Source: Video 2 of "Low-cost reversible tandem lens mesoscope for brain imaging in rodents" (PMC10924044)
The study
The authors build a widefield fluorescence microscope from two machine vision lenses and a CMOS camera. Swapping the lenses gives a large or a small field of view. They test it on resolution targets, brain slices and living rat and mouse pups.

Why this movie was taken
It is an in vivo test in a neonatal mouse (P8-10, Shank3B line, individual genotype not given), isoflurane-anaesthetised, head-fixed and imaged through the skull. AAV9 jGCaMP7s (synapsin promoter) was injected into the transverse sinus at P1. Single panel: grey is the mean projection of the raw recording; overlaid colour is calcium-related fluorescence change (DF/F), apparently from purple (low) through cyan to yellow-green (high). No stimulus is described. Acquired at 10 Hz with 4 × 4 binning; the matching figure uses 600 frames (1 min). No clock or scale bar is visible; the large field is 12.6 × 10.5 mm.

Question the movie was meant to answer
What calcium signals, if any, can this mesoscope detect across the imaged brain surface, and how do they vary in place and time?

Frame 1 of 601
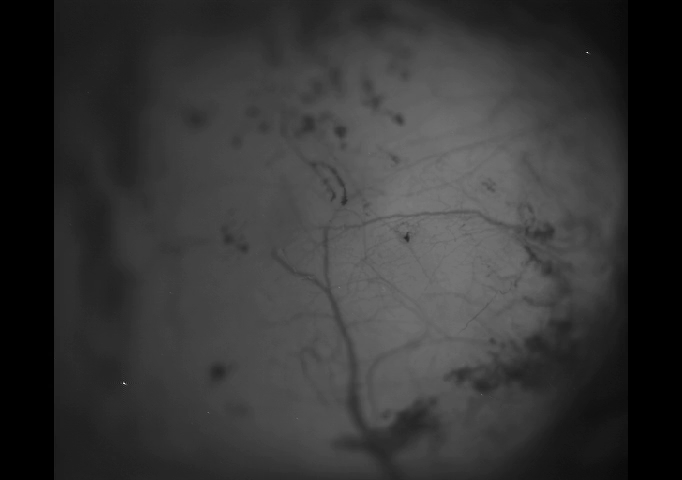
The cortex of a mouse pup about nine days old lies here beneath thin, translucent skull. Its neurons carry jGCaMP7s, driven by the synapsin promoter. When they fire, calcium enters through voltage-gated channels and synaptic receptors, binds the sensor and raises its fluorescence. At this scale each point pools many cell bodies and their neuropil, so the signal reports population activity rather than single spikes, and the sensor's slow decay outlasts the firing itself.

Haemoglobin absorbs the light, so blood vessels stand out dark: a thick trunk, probably a draining vein, gathers branches that divide into a fine network over the better-focused cortex. The dark irregular patches are probably blood in or on the skull and meninges, and could hide activity beneath them.

In other work, cortex at this age, before eye opening, is active in intermittent, spontaneous bursts separated by silence, and isoflurane tends to suppress them. With no stimulus described, the recording asks where and when such events arise.

At this moment no area shows a calcium rise above the display threshold; only the anatomy is visible. Because the grey image is a time average, its brightness reflects sensor expression, illumination and tissue clarity, not current firing. The cortex is probably between bursts, though weak activity could go undetected.

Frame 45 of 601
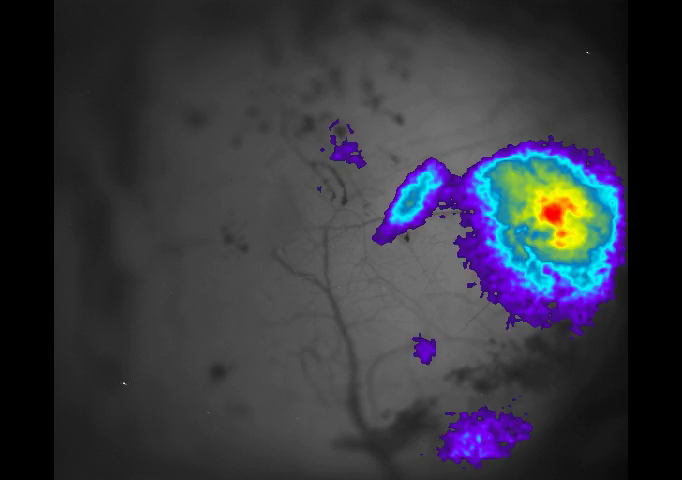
A large population of cortical neurons has just fired together, ending several seconds of weak, scattered activity. First, small patches of calcium near the upper vessel branches came and went at about 0.9 s and again from 2 to 3 s, staying close to threshold. A faint rise then appeared at the outer edge of the visible cortex at about 3.2 s and grew slowly for 0.7 s. Over the next 0.6 s it became a broad, intense domain. Its peak moved inward from that first patch by nearly 2 mm if this is the large field, which suggests recruitment from the edge.

The slow start followed by steep growth probably reflects weak drive that eventually ignited recurrent glutamatergic excitation, perhaps helped by thalamic input, as in spontaneous bursts of neonatal sensory cortex. This burst evidently occurs despite isoflurane.

An elongated neighbouring domain has its own peak. It began as a separate small spot 0.2 s ago, with silent cortex between it and the main domain, and a weak bridge joined them only afterwards. Light scattered through the skull would blur borders but not readily create a second peak, so this is probably a connected area or one sharing the same input. A weaker, separate patch near the lower margin was already rising a second before the main burst, and another small patch has just appeared above it. The areas involved cannot be identified from these frames.

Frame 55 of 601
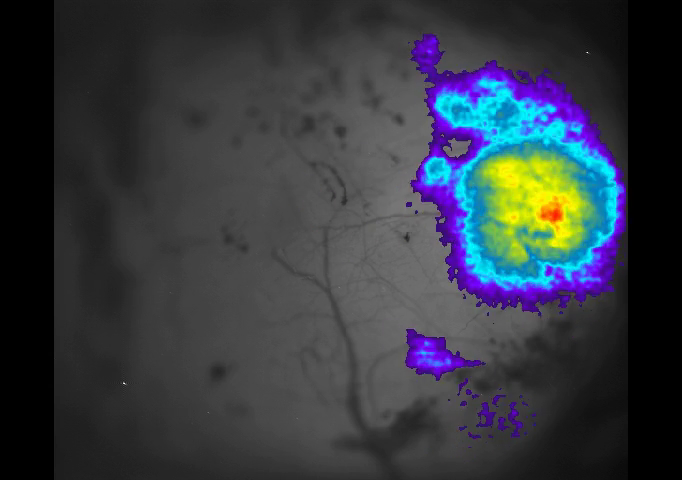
The burst has now lasted about a second and is recruiting neighbouring cortex in two steps. The main population reached its strongest calcium signal within about 0.3 s, then its core weakened without moving, so this looks more like a locally sustained burst than a wave sweeping past. A separate population above it rose early with its own peak and faded, then rose again over a wider area that merges with the main domain. That second rise suggests renewed firing, probably through a shared input or corticocortical connections, since lingering sensor signal cannot make calcium rise again.

The elongated neighbour first joined the main domain more strongly, then lost most of its signal within about half a second. The main domain stayed high meanwhile, so slow sensor decay alone is unlikely to explain its persistence; its neurons probably kept firing. The patch near the lower margin faded while the one above it grew modestly, so these areas do not simply follow the main burst.

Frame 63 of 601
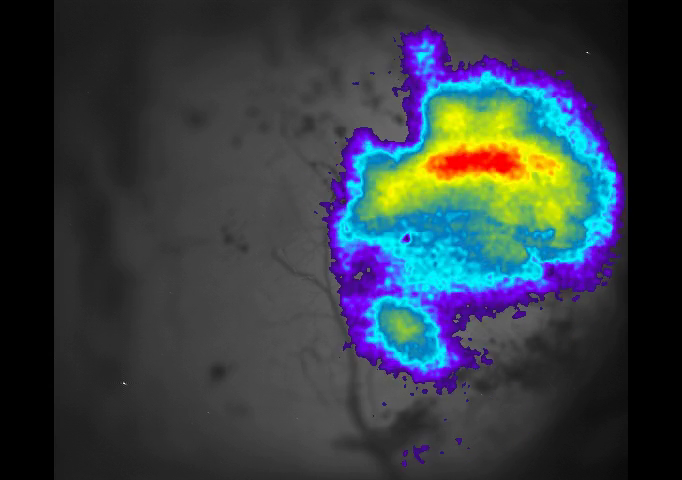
Activity is now spreading inward across the cortex, recruiting populations that were below threshold 0.8 s ago. A small focus beside the main domain strengthened first. The silent gap between it and the upper population then filled, and their shared border became the strongest site, an elongated band, as the original core weakened modestly. Such a rise in previously quiet cortex requires new firing, probably relayed through local excitatory synapses and corticocortical axons. This corrects my earlier reading of a mainly local burst: it also propagates.

The inner edge advanced toward the vessel trunk mostly in the first half second, about 2 mm if this is the large field, then nearly stopped. Inhibition, fewer connections or poor sensor expression could explain the limit. The lower patch intensified around its own peak before a weak bridge joined it to the main domain, so shared thalamic or long-range cortical input is more likely than simple spread from the main domain.

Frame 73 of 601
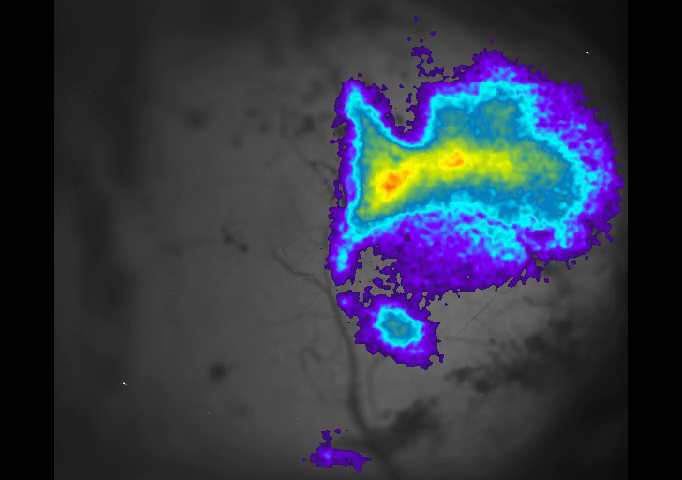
The burst is dying down across most of the cortex, while neurons along its inner border take over as its most persistent part. Calcium fell at the outer edge, in the original core and then in the central band. This suggests that firing there has dropped and calcium is being pumped out, probably helped by synaptic depression, inhibition and potassium currents.

Populations near the vessel trunk did the opposite. A focus there strengthened over about half a second and then largely held, and activity extended up the border as a narrow strip where there had been no detectable rise. Passive decay cannot produce this, so the burst's centre of activity has moved inward.

This inner limit is now strikingly straight, following the upper trunk and continuing beyond it for over 4 mm in all if this is the large field. It may be the midline, with the trunk part of the sagittal sinus, but the anatomy is ambiguous. The trunk narrows and divides partway along the border, whereas in other recordings from this study the sinus runs unbroken between two hemispheres. Uneven labelling or an area boundary could also set the limit. The other side stays silent or poorly labelled, apart from a weak new patch at the lower margin. The separate lower population fades too, its bridge thinning.

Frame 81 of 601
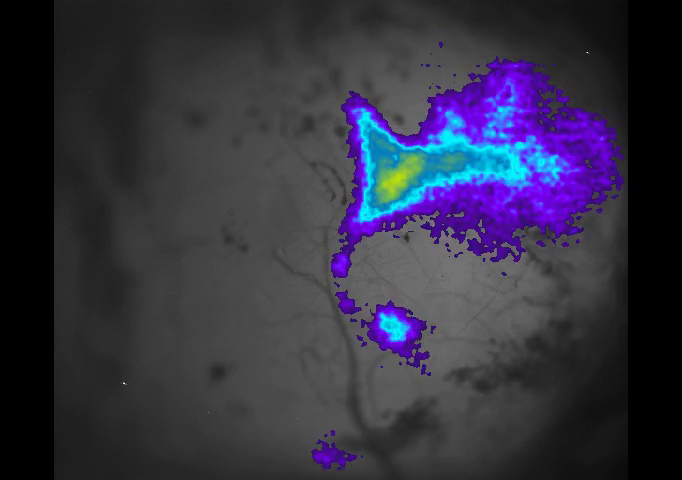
The burst is now ending everywhere at once. Over 0.8 s calcium fell in every active population and no new cortex was recruited, so most neurons have probably stopped firing together while pumps and exchangers clear calcium and the slow sensor releases what it bound. The upper and outer populations dropped most in the first 0.3 s, then faded more gently, as expected once the drive is withdrawn.

What remains is a wedge, strongest beside the presumed midline and tapering outward along the former central band. Its inner focus also weakened throughout, so its persistence no longer requires sustained firing: these neurons were recruited late and reached a high peak, so they would be last to fall below threshold. Some residual firing remains possible.

The border strip has broken into small remnants and the separate lower population has shrunk around an unmoved peak. The weak patch at the lower margin briefly broadened, then receded, without developing into a burst. The straight inner edge persists, which still fits a midline.

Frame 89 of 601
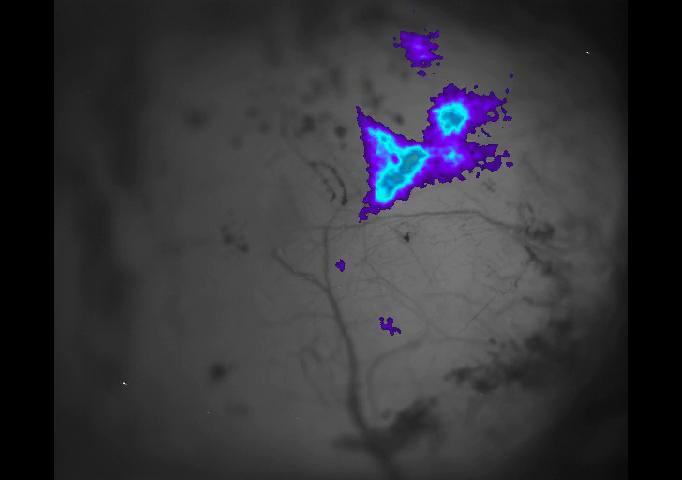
Two small populations fired again as the burst died, so the shutdown was not as uniform as I described. Within 0.3 s, neurons in the upper domain rose from weak calcium to a compact, intense focus, and a separate patch beyond them emerged from below threshold. Both rose while the outer cortex was falling, so residual sensor signal cannot explain them. Their near-simultaneous rise at separate peaks suggests a shared thalamic or corticocortical input, though fast spread between them is possible.

Neither focus re-ignited the surrounding cortex. Both weakened over the next half second, as the outer part of the main domain fell below threshold. Its neurons were probably still held back by depressed synapses, inhibition or potassium currents, so the renewed drive stayed local.

The wedge by the presumed midline declined steadily without moving, which supports passive calcium clearance there. The separate lower population has almost vanished, and the patch at the lower margin is gone.

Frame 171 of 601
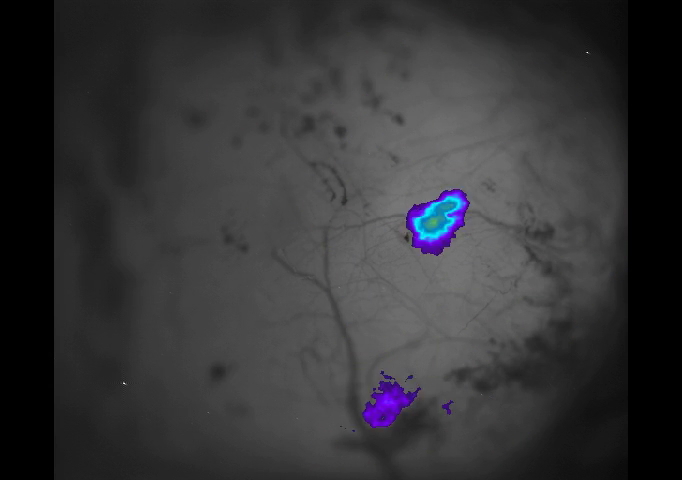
Cortical activity has changed from one extended burst into separate events. About half a second after the last view, when only the wedge and faint remnants of the two small foci were left, neurons in the band by the presumed midline rebounded within 0.2 s to intense calcium. A broad population above them and a tiny focus on the trunk joined at the same moment. Such a sudden joint rise points to shared input or very fast spread, and it shows that this cortex could be re-excited soon after the main burst.

All three then faded for about 1.5 s, and the band had almost vanished when it fired again at about 11.5 s, this time nearly alone and in a compact core. So the band did not simply outlast its neighbours; its neurons fired a second time, perhaps because they are more excitable or receive an input the upper population does not.

As this second firing faded, a weak, rounded patch appeared across the presumed midline and peaked near 12.9 s, so that side probably has some labelled, active neurons. Delayed callosal input could explain it, but so could independent firing.

No activity was detectable from about 13.5 to 16.5 s, probably a recovery period. Calcium then rose weakly near the lower trunk. About 0.4 s later it rose strongly in a compact, two-peaked population beneath the upper vessel branch, with silent cortex between them. The lower population led, but nothing visible spread from one to the other, so a shared or long-range input is likely.

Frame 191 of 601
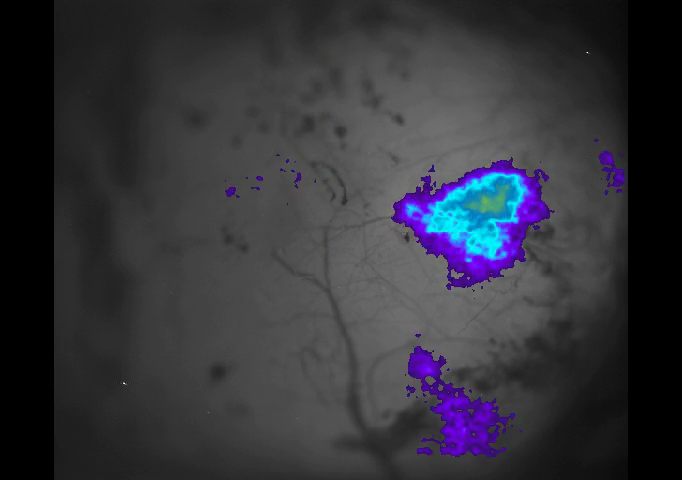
Neurons beneath the upper vessel branch quickly built a strong burst, then activity passed to other populations. Within 0.4 s their calcium reached an intense two-peaked core, while the population near the lower trunk also strengthened. This joint rise supports shared input, but the lower population soon faded and the upper one held for about 0.4 s more, probably through recurrent excitation.

Across the presumed midline, a weak scatter accompanied the first peak. As the burst declined, a broad domain rose there, peaking almost a second after it. For a few tenths of a second it covered more cortex than the original burst, though with weaker calcium, and it extended along the border. Its opposite trend argues against scattered light and suggests neurons there fired, perhaps through delayed callosal input or independently. It fell below threshold over about 0.6 s, no faster than other weak populations here, so its decay needs no special explanation. Motion or blood-related signal in this dim tissue still cannot be excluded.

While that domain was at its height, the first domain rose again at a site farther from the border, over 1 mm away if this is the large field. The original site kept losing calcium. This requires new firing, so activity shifted outward, opposite to the first burst. Two weak lower populations then appeared lateral to the earlier one, along with a faint one at the outer edge.

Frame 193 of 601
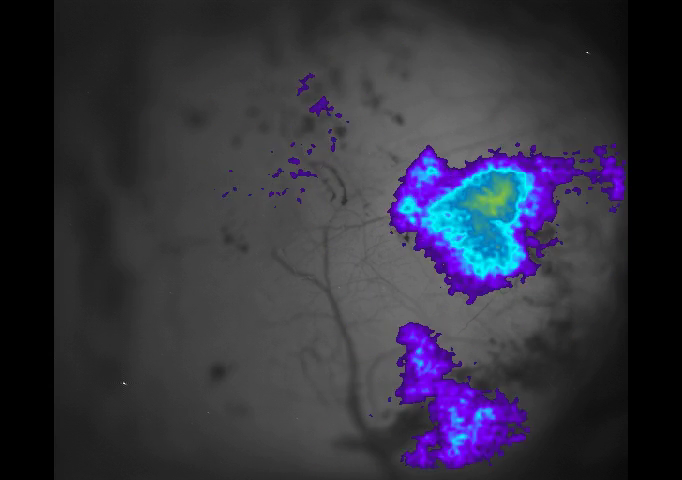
Several separate populations of cortical neurons are now being driven harder together. Within 0.2 s the upper domain's calcium peak strengthened without moving, its lobe toward the lower cortex rose to join the intense core, and small foci appeared on its midline side. The fixed peak suggests local recurrent excitation amplifying the renewed burst. The outward shift I described has paused, and much of the border's modest expansion may simply be surrounding neurons crossing the display threshold.

The two lower populations also rose around their own peaks and merged, while a strip of cortex between them and the upper domain stayed below threshold. Parallel growth across that gap favours shared thalamic or long-range cortical input over spread through neighbouring tissue. At the lateral side, a thin, patchy bridge now reaches the weak outer population, so limited local spread is possible there. The notch beside it lies over a dark, probably blood-covered patch, which could hide active neurons. Across the presumed midline there is only weak scatter, too little to show a mirrored response.

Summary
Neurons in this neonatal cortex produced intermittent, apparently spontaneous population bursts under isoflurane. Firing admits calcium, jGCaMP7s reports it, and the sensor's slow decay prolongs the signal. Synchrony probably comes from recurrent excitation combined with shared thalamic or long-range input.

Times assume 10 Hz. After weak, patchy activity, a faint rise at the outer edge from 3.2 s ignited into a large burst by 4.5 s. By 6.2 s neighbouring cortex had joined, and by 7.2 s activity had shifted inward to a straight border, possibly the midline. Calcium fell broadly by 8.0 s, but two small foci fired again before 8.8 s. The inner band rebounded at 9.5 s and fired once more, nearly alone, at 11.5 s. About 3 s of silence followed. At 16.7–17.1 s a lower and then an upper population became active. The upper one burst, declined while a broad domain rose across the border, then rose again farther outward by 19.0–19.2 s. The notes stop there, but the recording continues: smaller events to 40 s, a ring of active cortex around a quieter centre near 41–43 s, the most extensive burst at about 54–55 s, and silence from 57 s to the end.

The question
The movie answers this largely at population scale. The mesoscope detects fluorescence changes through the skull, from a baseline without detectable events (frame 1) to compact patches (frame 171) and domains several millimetres wide, if this is the large field (frame 55). Activity spreads and migrates (frames 55–81), separate regions rise together (frame 193), and silent gaps separate events. Most signals lie on one side of the border.

It does not resolve single cells or name areas. In modelling of mouse cortex, fluorescence from a deep source can spread over 3–4 mm at the surface (PMC7647397), so domain edges may overstate the active area. Uneven labelling, skull blood and the display threshold could hide activity. The signal is drawn on a fixed average image and no blood or motion correction is described, so motion cannot be checked and the weakest signals are uncertain. One animal and one minute cannot establish typical patterns.

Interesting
1. The first burst took about 2.5 s from ignition to its greatest extent, moved inward and lasted longest in the band beside the border (frames 41–89). The burst at 54–55 s also ended in a band there (frames 549–563), whereas the event at 17–19 s shifted outward. Isoflurane bursts in adult rats also start at shifting foci, but usually cross the cortex within 100 ms (PMC7835516), so slow recruitment may reflect immature connections. It could also reflect separate inputs arriving in turn. I am confident of the shifts, less so of the cause. Longer recordings, changing isoflurane depth and silencing the starting area would test this.

2. Upper and lower populations became active close together across a silent gap (frames 167–173 and 193), suggesting shared thalamic or long-range cortical drive. The lower one led by about 0.4 s the first time. I am moderately confident, since coincidence is possible in so few events. Correlating many events, then recording from or silencing thalamus, would test it.

3. Across the border, a broad but weaker domain followed the 17.5 s burst by almost a second (frames 181–187), while the first large burst had no such partner. Another recording in this study shows nearly mirrored bursts on both sides of a clear sinus. Here some later populations extend continuously over the border (frames 375–401), so it may not be the midline. If it is, immature callosal coupling, anaesthesia or poor labelling could explain the weak partner. My confidence is low. Atlas registration, histology for jGCaMP7s, an isosbestic or reflectance control, awake imaging and wild-type versus Shank3B littermates would separate these.

